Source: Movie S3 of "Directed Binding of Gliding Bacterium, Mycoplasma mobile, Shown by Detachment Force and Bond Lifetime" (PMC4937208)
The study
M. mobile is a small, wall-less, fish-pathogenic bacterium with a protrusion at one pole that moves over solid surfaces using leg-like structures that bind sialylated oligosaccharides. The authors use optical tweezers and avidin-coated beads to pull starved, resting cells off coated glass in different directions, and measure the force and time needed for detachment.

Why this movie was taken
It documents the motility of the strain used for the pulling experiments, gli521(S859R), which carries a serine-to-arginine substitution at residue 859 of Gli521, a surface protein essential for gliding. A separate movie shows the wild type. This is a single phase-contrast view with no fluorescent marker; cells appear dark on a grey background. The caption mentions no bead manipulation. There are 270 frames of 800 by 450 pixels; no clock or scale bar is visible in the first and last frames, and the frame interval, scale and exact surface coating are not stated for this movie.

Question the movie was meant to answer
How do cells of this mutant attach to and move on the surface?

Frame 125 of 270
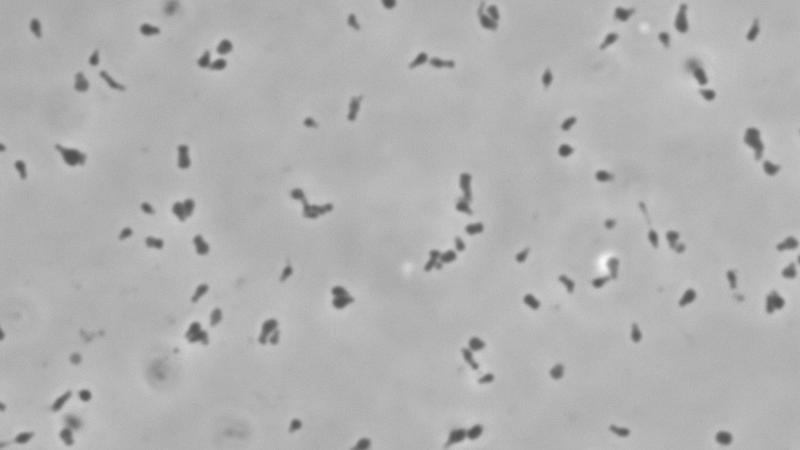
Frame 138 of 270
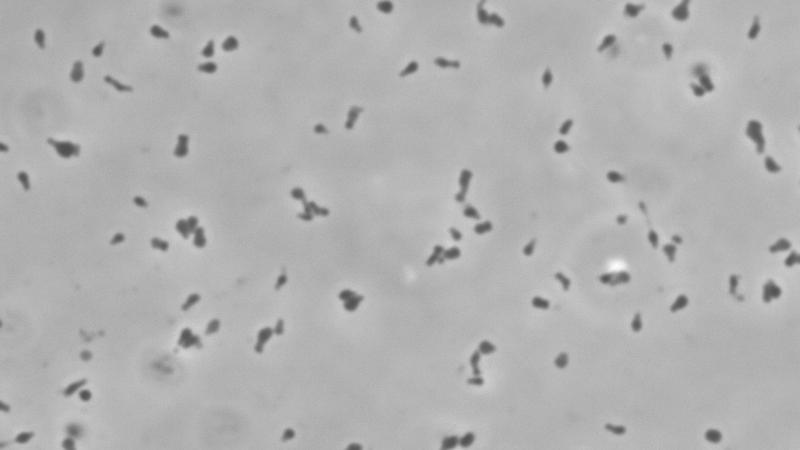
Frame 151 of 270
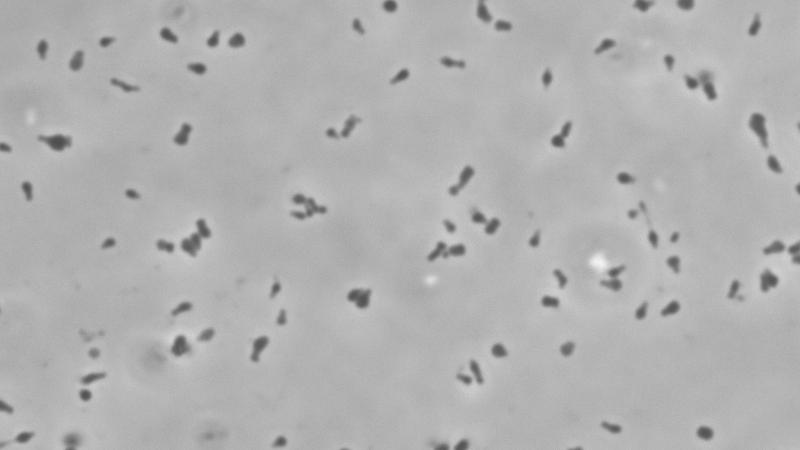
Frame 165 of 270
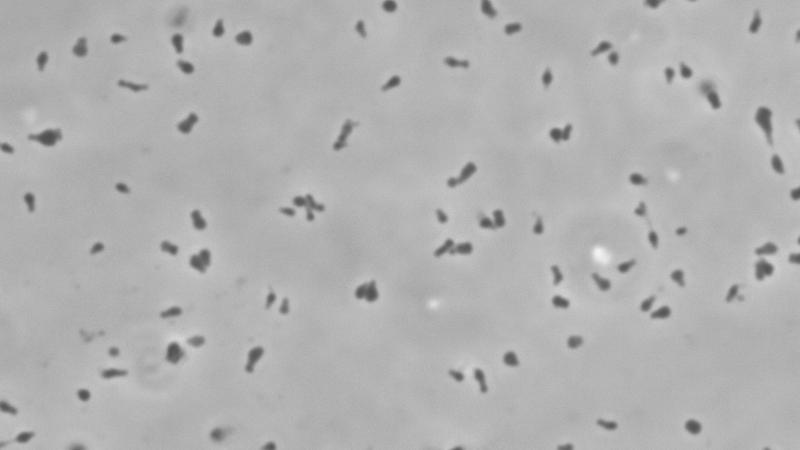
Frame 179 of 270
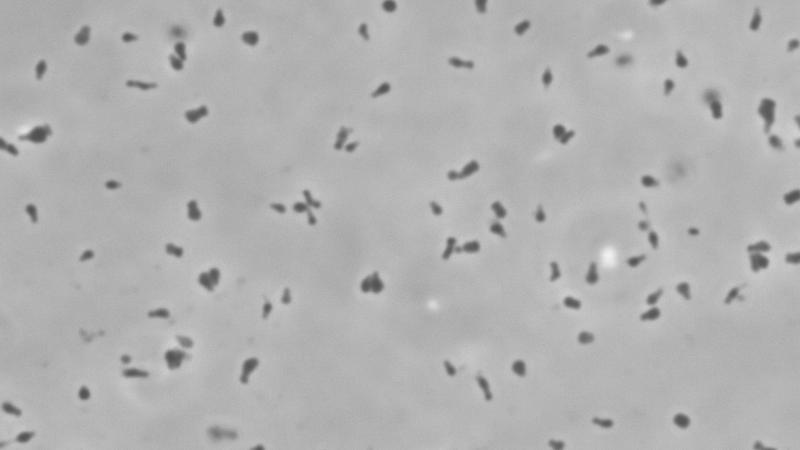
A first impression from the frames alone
A thin tether stretches between two cells, then the smaller cell is drawn back and lifted. Seen: the large cell moves away while the smaller one stays nearly in place, and a fine thread joins its neck to the smaller cell (clearest at 139-165). The gap widens until about 165. Between about 165 and 170 the smaller cell moves back toward the neck by about half a body length or more, faster than gliders cover in five frames. It keeps closing, blurs at 179-193, then refocuses by 200-203 and follows the large cell. Inference: a membrane tether stored tension, the smaller cell's feet let go, and the tether retracted and pulled it off the glass. The notes describe only a cell swinging under the neck and say contacts part without recoil. This would be pulling along a defined direction by a neighbour, a natural analogue of the tweezers test.

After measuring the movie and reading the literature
Gliding bacterium's stuck neighbour snaps toward it
In one pair of cells in one movie of a mutant fish mycoplasma, a small cell joined by a faint line to a larger moving neighbour lagged behind, then jumped toward it within about four frames, blurred, and followed it to the end of the movie.

This report rests on one pair of cells in one movie. Three tests that the mechanism needs could not be run: a membrane label, a force measurement, and a known scale and frame interval. A fourth, repeat in free-gliding wild type, was run and found no case.

Mycoplasma mobile holds glass with many leg-like molecules and normally glides thin end first. Here a large object, possibly two joined cells, moves up the right side with its neck trailing and a small cell behind it. They touch side by side at frame 1 and the contact shifts to the neck. The small cell first moves along more slowly, then from frame 145 to 168 stops moving upward while drifting sideways. The centroid distance reaches 46.2 pixels and the gap 17.7. A faint line crosses the gap, darker than its flanks in 19 of 19 frames; 1.6% of 310 control samples are as dark. The neck lengthens by about three pixels and later shortens.

The small cell then moves 6.5 and 4.5 pixels in consecutive frames, within 11 degrees of the neck direction, and slows exponentially (time constant 1.8 frames). That first step is the largest of 13,236 linked steps in this movie. Size alone is weak evidence: free-swinging material reaches 5.7 pixels, and wild type has a 7.5-pixel step. Direction, slowing to a plateau, the line and later following favour a link. Frame differences are flat, so there was no splice.

The simplest account is a lengthened link, release from the glass and retraction, about 70% likely. What was seen is the motion. What is untested is why the hold failed, what the link is made of, and whether the cell was pulled forward or backward; its shape is too symmetric to tell. The mutant binds weakly, so it may have let go by chance. At an assumed scale and frame rate, drag in the snap is about 0.1 piconewton, which gives no support to forces like the 20-35 measured with tweezers. The event is therefore not evidence on directed binding.

The nearest paper is the source itself, which shows elongation, release and return of a bead, the same kind of mechanics with an artificial puller. Figures 2 to 4 were known from their legends only. What is left as new is a natural neighbour in the puller's place, seen once. In wild type a pair parts with a jump in the opposite sense. It is an ordinary consequence of known properties, cleanly measured but unreplicated.

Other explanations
1. Active glide back to the neck (about 7%). Against: peak step nine times the median, blur at once. By eye the faint taper points away from the neck, but mask skewness (0.01-0.16) cannot confirm it, so 'blunt end first' is not measured.
2. Release then diffusion or flow with no link (about 13%). For: 16 of 27 fast steps are free-swinging material. Against: direction within 11 degrees, exponential slowing to a plateau, dark line, about 100 frames of following.
3. Neck plus halo mimicking the thread (about 10%; concerns the thread, not the snap). For: 1.6% of controls as dark, compression. Against: 19 of 19 frames dark.
4. Link is an unfinished division bridge or the drawn-out neck itself rather than a secondary tether (about 40%; compatible with the best explanation). Side-by-side contact at frame 1, shifting to the neck by 80-110, is mildly against a simple bridge.
5. Splice or dropped frames (<2%): flat difference trace.

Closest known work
PMC4937208 (opened; nearest): same - a loaded M. mobile cell elongates, its feet release, and the load relaxes; differs - the puller is an optically trapped bead on a starved cell, not a moving neighbour. Left as new: only the natural neighbour as puller and the following afterward, seen once.
PMC8498583 (opened, passages): M. pneumoniae gliding against a trapped bead to stall (19.7 and 23.7 pN) or detachment; quotes about 113 pN for M. mobile. No cell pair or thread.
PMC4923136 (opened, passages): M. pneumoniae review; passages touch organelle duplication and cytokinesis, no link recoil.
PMC6068192, PMC3211838 (not opened, abstract openings only): M. mobile ghosts; lipid nanotubes between vesicles.
Nine keyword searches found no report of this; they cover only open titles and abstracts.

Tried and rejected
Small-cell polarity by mask skewness: 0.01-0.16, too weak, so my earlier statement that it moved blunt end first is withdrawn as a measurement. The 98% thin-end-first figure (91 segments, chosen for skew >0.25 and elongation >1.3) applies only to clearly tapered cells and cannot be applied to it. The large object (335-349 px area, against about 150) moves wide end first, contrary to that rule, and may be two joined cells. Its speed gain after the snap lasts about eight frames and then falls below the earlier value, so it is not proof of unloading. First tracking pass mislinked the objects. Masks merge after 188, so late distances were not fitted. A second quick shift at 210-211 is a swing of the following cell. The S1 jump was rejected as a replicate because of its opposite sense.

